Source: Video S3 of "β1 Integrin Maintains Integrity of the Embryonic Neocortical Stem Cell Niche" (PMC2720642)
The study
The authors interfere with the binding of laminins to β1 integrin receptors at the ventricular surface of the embryonic mouse neocortex, and test what this interaction does for the neural stem cells (radial glia) there. These cells normally have an apical process contacting the ventricular surface and a basal process contacting the pial surface.

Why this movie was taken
It is the treated slice; a separate movie shows an isotype control antibody. A wild-type E14.5 embryo was electroporated in utero with farnesylated (membrane-targeted) eGFP, and a 300 µm living brain slice was cut 24 h later. A drop of matrigel with β1 integrin blocking antibody (label "β1 blocking Ab") was put in the lateral ventricle. Grey signal is eGFP-F in electroporated cells of the ventricular zone. Multiphoton imaging, single panel; each frame projects a 40 µm z-stack. Stacks were taken every 2 min, recordings usually lasted 10 h; the file has 62 frames and no clock, so the frame interval is unsure. Scale bar 25 µm according to the caption. The drawn rectangle and oval are not explained, and slice orientation is not labelled.

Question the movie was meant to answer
Does the shape or position of the labelled cells and their processes change over time with this antibody in the ventricle, and if so, how?

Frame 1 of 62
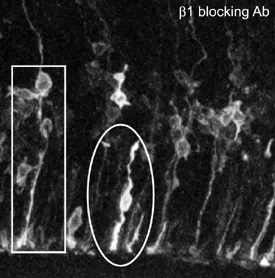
The ventricular zone of the embryonic neocortex is a pseudostratified epithelium of radial glia, the neural stem cells, each spanning from ventricle to pia. In such cells the nucleus shuttles along the apicobasal axis with the cell cycle and divides at the ventricle, while the apical endfoot stays anchored in the surface by adherens junctions. Laminin binding to β1 integrin may add to that anchorage, and the antibody in the ventricle tests this by blocking β1 integrin where endfeet meet the lumen.

At this first frame the tissue still looks largely attached. Farnesylated eGFP outlines many apical processes that converge on one sharp border, presumably the ventricular surface, several widening there into endfeet. Somata sit at different depths, as expected of unsynchronised nuclear migration. In the rectangle, a long apical process runs from the surface toward a rounded soma deep in the tissue, with a thin basal fibre continuing toward the pia, though overlapping cells in the projection could contribute. In the oval, a strongly labelled cell has its soma midway and a thick apical process reaching the border. Short-branched cells farther from the ventricle are probably intermediate progenitors or young neurons. Time since antibody addition is unknown, so early effects cannot be excluded.

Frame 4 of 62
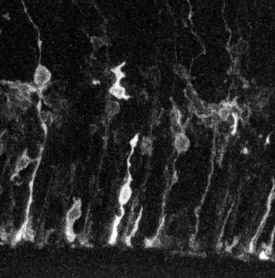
The radial glia are still anchored at the ventricle: endfeet in both marked regions, and most of their neighbours, still reach the surface, and the somata there keep nearly the same distance from it once a small shift of the whole slice is discounted. So detachment has not begun visibly, which suggests that any effect of blocking β1 integrin takes longer or that the adherens junctions are still holding.

The processes themselves are changing shape. In the oval cell, the basal process thins and its tip gathers into a swelling, while the apical process narrows to a small kink just below the soma and remains thick toward the endfoot. A cell beside the surface draws out a more distinct apical stalk, possibly as its nucleus begins to move basally. Actomyosin and microtubule remodelling probably drive both changes, but they could occur without the antibody.

Deeper, the short-branched cells extend and retract protrusions, supporting their reading as multipolar progenitors or young neurons.

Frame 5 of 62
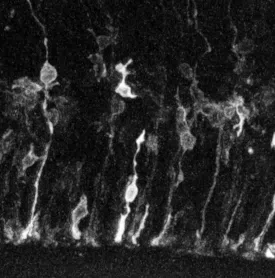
The radial glia are still anchored, so blocking β1 integrin has not visibly released their endfeet yet. After the shared drift of the slice is discounted, the rectangle cell and the oval cell keep their soma-to-surface distance, and their apical processes still end at the ventricle. The oval cell also keeps its kink below the soma and its basal swelling, so these are lasting shapes rather than flicker.

The cell beside the surface is remodelling in place. Its blunt basal end tapers to a point, its soma becomes angular and its apical stalk narrows, probably through cortical actomyosin. Its soma does not move basally, so the nuclear movement suggested earlier is not supported so far.

The deeper multipolar cells change most. Near the rectangle soma, a long lateral extension gives way to a compact, ruffled mass, while the brightest cell reshapes its branches. Such protrusive activity is normal for these cells and, without the control, cannot be attributed to the antibody.

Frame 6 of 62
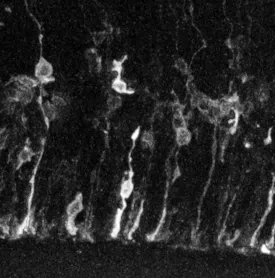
The radial glia remain attached at the ventricle. Once the slice drift is discounted, the endfeet in both marked regions still end at the surface, and the oval soma lies at the same depth, with its thin neck and spindle-shaped basal swelling retained. Blocking β1 integrin has therefore still not visibly released them.

The cell beside the surface broadens its apical stalk again while its soma stays in place. The narrowing noted earlier was thus reversible, more like local redistribution of cytoplasm and cortical tension than a step toward detachment.

The rectangle soma now tapers into its basal process and carries a thicker lateral protrusion at its base. Its apical process is very faint partway down, just above a blunt lower segment. This may be a thin stretch, or two overlapping cells, so continuity from soma to endfoot is uncertain.

Deeper, the brightest multipolar cell rounds its soma and keeps its lateral branch, probably ordinary actin-driven remodelling.

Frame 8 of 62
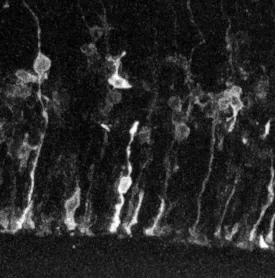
The radial glia are still anchored at the ventricle, so β1 integrin blockade has not visibly released them. Endfeet of the rectangle cell, the oval cell and most neighbours end at the surface, and both somata keep their depth once slice drift is discounted. The rectangle cell's apical process can now be followed more continuously through its faint stretch, favouring one thin process over two overlapping cells.

The cell beside the surface draws its blunt basal end into a fine process over two frames while its soma stays in place, perhaps re-extending basally after division, though no division was seen.

In the oval cell, the abrupt step below the neck softens and the apical process becomes lumpier, probably as cytoplasm redistributes. A neighbouring apical process thins above a thick surface segment; this could be early remodelling or merely weak signal.

The brightest multipolar cell absorbs its lateral branch into a flattened soma and slims its forked process, continuing its actin-driven remodelling.

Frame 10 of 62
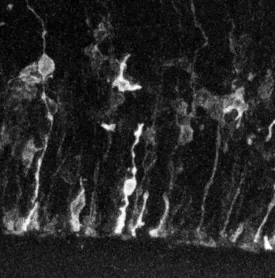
The radial glia are still holding on at the ventricle. Endfeet in both marked regions and most of their neighbours reach the surface, and the somata keep their depth apart from slice drift, so blocking β1 integrin has not visibly released them.

The activity is in the processes. The cell beside the surface strengthens its fine basal process, whose tip now carries a small hook, while its soma stays put; this fits basal exploration, probably actin-driven. The oval cell's basal process becomes wavier and its terminal swelling flares, and the step below its neck sharpens again, so the earlier softening was reversible.

In the rectangle cell, the apical process tapers beside the blunt top of a thicker surface segment. The single-process reading is therefore less secure: two overlapping cells remain possible.

The brightest multipolar cell loses one branch of its fork and lengthens a lateral protrusion from its soma, exchanging branches without net migration.

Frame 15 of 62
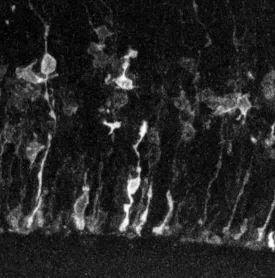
The radial glia still hold the ventricle, but two apical processes are now clearly thinning. In the oval cell, the thin neck below the soma lengthens toward the ventricle over these frames, leaving one bulge partway down and a narrower endfoot still at the surface. The thinning is progressive, unlike the earlier fluctuations, and could reflect cytoplasm withdrawing toward the soma or endfoot. It might precede detachment, but blocking β1 integrin cannot yet be named as the cause. The basal process bends more sharply.

The neighbouring process that had begun to thin now fades out between its deep soma, which is still in view, and a thick segment rooted at the surface. A process stretched or broken partway would look like this, but so would two overlapping cells with the dimmer one leaving the imaged depth. In the rectangle, the upper process also fades beside, rather than into, the blunt top of the surface segment, and the same two readings apply.

The cell beside the surface keeps its position and basal process. Deeper, the brightest multipolar cell withdraws its lateral protrusion, suggesting active actin remodelling without clear migration.

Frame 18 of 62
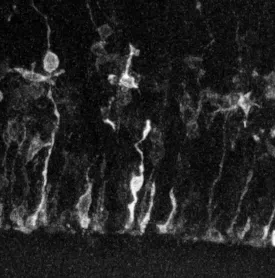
The radial glia remain attached, and in the rectangle the upper apical process now joins the surface segment more closely, the faint stretch between them having filled in. One continuous cell fits this better than before, with membrane or cytoplasm moving into a very thin stretch, but two overlapping cells could also line up this way after a small shift in depth.

In the oval cell, the soma keeps its depth and the apical process keeps its bulge, while the part nearest the ventricle goes on narrowing and dims at the last frame. That could be early weakening of the endfoot under β1 integrin blockade, but one dim frame is weak evidence and contact is not visibly lost. Its basal process kinks more sharply.

The cell beside the surface smooths its swollen basal end into a taper without moving. Deeper, the multipolar cell beside the rectangle soma flattens sideways, another becomes star-shaped, and the small three-pronged tip retracts to a single curved stub, consistent with continuing actin turnover.

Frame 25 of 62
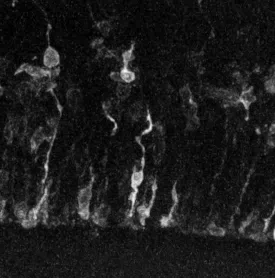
The oval cell's grip on the ventricle is now uncertain, the closest sign so far of a weakening endfoot. Its soma stays near its earlier depth, but its apical process thins, and the half nearest the ventricle fades at frames 20, 22 and 24, returning fainter each time to a taper that ends just short of the surface. Because the fading falls in alternate frames, it probably comes from the scan rather than from regrowth; the decline underneath is steady. A very thin or out-of-focus thread could still connect the cell, so this is not proven detachment under β1 integrin blockade. Basally, its compact swelling thins into a longer, fine tip.

A second long apical process, running to a group of deeper cells, loses its lower end from about frame 20 and dims along its length. It may be letting go too, although deep cells there are dimming generally, as if leaving the imaged volume. In the rectangle, the faint break reopens with the two segments offset.

Most other endfeet remain attached. The oval cell's nearest neighbour slims while a rounded swelling appears near its base, either its own bulge or another cell. Deeper, the multipolar cells continue protrusion turnover without clear migration.

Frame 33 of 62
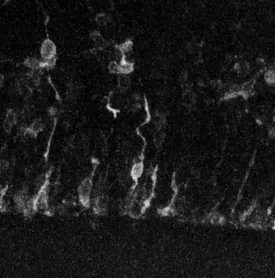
The oval cell has probably begun to lose its ventricular attachment. Its apical process is reduced to a stub below the soma, leaving only faint signal toward the surface. A longer process reappears at frames 27, 29 and, faintly, 31, always in alternate frames, so this is more likely uneven sampling of a thin thread than regrowth. The soma does not move away from the ventricle; it edges a few micrometres closer while the process shortens. This is what weakened endfoot adhesion under β1 integrin blockade would predict, although a thread too thin to see could remain.

The rectangle cell's break is now sustained: its apical process ends in a small bulb above the surface segment, apart from a faint bridge at frame 29, and a second gap opens higher up. The bulb suggests a retracting or thinning process, but whether the basal segment is its severed endfoot or another cell stays unresolved.

The cell beside the surface gathers its fine basal tip into a knob. Many other endfeet still line an intact ventricular border, so any release is cell by cell. Deeper, the star-shaped cell stretches sideways, and a second rounded soma lies against the brightest multipolar cell, either a sister or a cell entering the imaged depth.

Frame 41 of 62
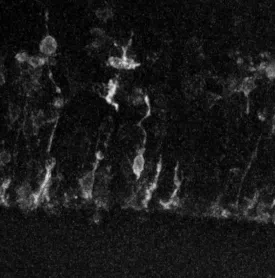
The oval cell keeps only a short remnant of its apical process, so loss of its ventricular contact is now more likely. The tail below its soma shortens, looks slightly longer around frames 36 and 37, then draws in to a short point that stays through the last frames. The soma does not escape basally; it and the deeper somata sit slightly nearer the ventricle, a shift shared by the tissue, and the basal process persists. Detachment, if complete, has therefore not freed the cell body to migrate. Weakened endfoot adhesion under β1 integrin blockade fits, but an unresolved thread or normal withdrawal remains possible.

In the rectangle, the apical process nearly meets the surface segment at frame 34, then separates again and its end bulb slims to a taper, so the bulb was no lasting sign of retraction. Most other visible endfeet stay attached.

Deeper, the small branched tip swells into a thick, ruffled body, probably as cytoplasm or a soma moves into it, though entry from outside the imaged depth is possible. The brightest multipolar cell and the soma beside it flatten into one lobed mass, and the star-shaped cell becomes compact with a process directed toward the ventricle.

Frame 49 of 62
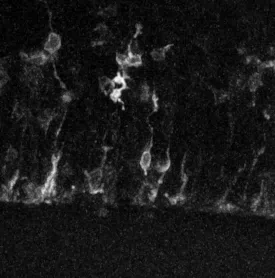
The oval cell remains drawn back from the ventricle: its apical tail stays a short, knobbed stub through these frames, with no lasting regrowth toward the surface. This strengthens the case for lost contact under β1 integrin blockade, though an unseen thread is still possible. The soma keeps its depth, so withdrawal has not set off basal nuclear movement.

Its neighbour stays attached, but a bulge on its upper apical process grows from about frame 44 into a rounded, soma-sized body by frames 48 and 49. A nucleus may be moving basally along the process, although another cell entering the imaged depth could look the same.

The cell beside the surface reshapes its basal knob into a hook and then a small crossbar, while a bright streak forms along its broad apical side, just short of the ventricular border. The rectangle cell's break persists, and a rounded knob brightens at the bend higher on its process, either a retraction bulb or a separate small cell.

Deeper, the ruffled body opens around a dark centre, probably membrane folding around its nucleus or a gap between protrusions. The brightest multipolar pair becomes lobed, and a further cell appears beside it, perhaps from outside the imaged depth.

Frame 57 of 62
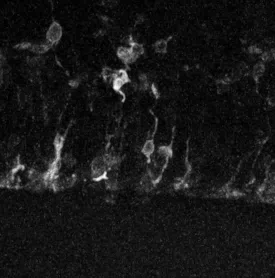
The oval cell stays withdrawn from the ventricle, and losing its apical process still has not set its soma moving. Its stub ends in a small knob throughout, and the soma turns angular but keeps its depth once drift is discounted. A faint line below the stub at frame 57 could be a residual thread or the neighbour's membrane, so complete detachment under β1 integrin blockade remains unproven.

That neighbour still reaches close to the surface. Its rounded body opens into a cap over a dim, larger outline reaching toward the ventricle, which weakens the suggestion of basal nuclear movement.

The cell beside the surface rounds up over a bright apical edge while its basal process fades. This could be rounding for mitosis, but the membrane label cannot show chromosomes and no division is seen.

In the rectangle, the upper process now ends in a rounded knob deep in the ventricular zone, and the stretch below it fades almost completely. The surface segment extends slender processes basally. A severed apical process with a retraction bulb fits the first change; the second favours two cells.

Deeper, the ruffled body closes its dark centre and sends a thick, curved process toward the ventricle.

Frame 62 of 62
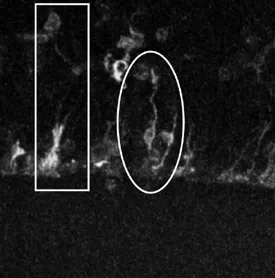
The oval cell ends the recording still withdrawn from the ventricle, while its basal process persists. Its apical stub tapers to a short tip without regrowing. Basally, the process becomes continuous with the formerly separate bright tip from frame 61, through either extension or a thin stretch filling with membrane.

Its neighbour regains a compact, angular soma, and its apical process ends in a small sideways foot near the surface; contact there is unclear. In the rectangle, the faint upper process still ends in a rounded knob far from the rooted surface segment, so one severed process or two cells remains unresolved.

The rounded cell beside the surface keeps its bright apical edge without dividing. Deeper, the ruffled body reopens around its dark centre as its curved process withdraws.

Overall, blocking β1 integrin is accompanied by probable endfoot loss in the oval cell and loss of visible continuity in a few other apical processes, while many endfeet still line the ventricle. No soma escapes basally; several end somewhat nearer the surface. In the isotype control slice, most bright bipolar cells keep straight processes down to the ventricle, which supports an antibody effect, but one control process also fades and returns, so single gaps are weak evidence.

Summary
Radial glia span the cortical wall, held at the ventricle by apical endfeet; adherens junctions, and possibly laminin bound to β1 integrin, anchor them. With β1 integrin blocked, most labelled cells still met the ventricle through frame 18. The oval cell's apical process thinned by frame 15, became uncertain near the surface around frames 20-25, and was a stub by frame 33 that stayed short through frame 62, while its basal process persisted. Its longer appearance at frames 27 and 29 follows an every-other-frame flicker and is probably not regrowth. The rectangle process looked continuous at frame 18, was interrupted by frames 28-33, and ended in a knob deep in the tissue by frame 57, leaving a rooted surface segment. Two other long apical processes also lost visible continuity, around frames 10-15 and from frame 20. Many other endfeet remained. Deeper multipolar cells remodelled without clear migration, as such cells normally do [PMC4231986]. If the file covers the usual 10 h, as the similarly long control recording does, frames are about 10 min apart.

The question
Yes for the processes, only modestly for position. The oval cell probably lost its ventricular contact: it reaches the surface at frames 1 and 15, but ends in a short stub at frames 41 and 62. The rectangle cell may have broken its apical process (compare frames 18 and 57), but two overlapping cells remain possible. No soma moved away from the ventricle; tracked somata ended roughly 6-12 µm nearer the surface if the control movie's scale bar applies. In the isotype control, most bright bipolar cells kept straight processes to the ventricle, and a nucleus descended and rounded at the surface, so the contrast fits weaker endfoot adhesion. Two limits remain: signal in the treated slice falls by nearly half by about frame 30, most in deep cells, so faint processes may go unseen; and one control process also faded and returned. One slice of each cannot settle the cause.

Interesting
The oval cell loses its apical process while its soma stays in the ventricular zone and even edges toward the surface. Apical contact may therefore be lost without immediately releasing the nucleus. Newborn neurons and intermediate progenitors normally retract apical processes too [PMC7892903], so this could be ordinary delamination. I am fairly confident of the withdrawal, less of complete detachment. Co-labelling ZO-1 or N-cadherin and a nuclear marker, with brighter membrane imaging, would test both.

Several interrupted processes share one pattern: a thick segment stays rooted at the surface while the part above it thins and fades. If these are single cells, they give way partway along the process rather than at the endfoot, which simple loss of endfoot adhesion would not predict. Confidence is low, because overlapping cells look the same. Sparse, multicolour labelling with unprojected stacks would decide.

A faint rounded body lies just beyond the ventricular border, below the cell beside the surface. It could be a shed endfoot, an extruded cell or debris, but similar bodies lie in the control lumen, so it is probably not specific to the antibody.

Somata approach the surface at different times, the oval cell mainly over frames 25-41 and the rectangle cell mainly after frame 33. Tissue compaction, apical nuclear movement or tilt of the slice could each contribute. My confidence is moderate for the shift and low for its cause; tracking nuclei and fixed landmarks in three dimensions would test it.

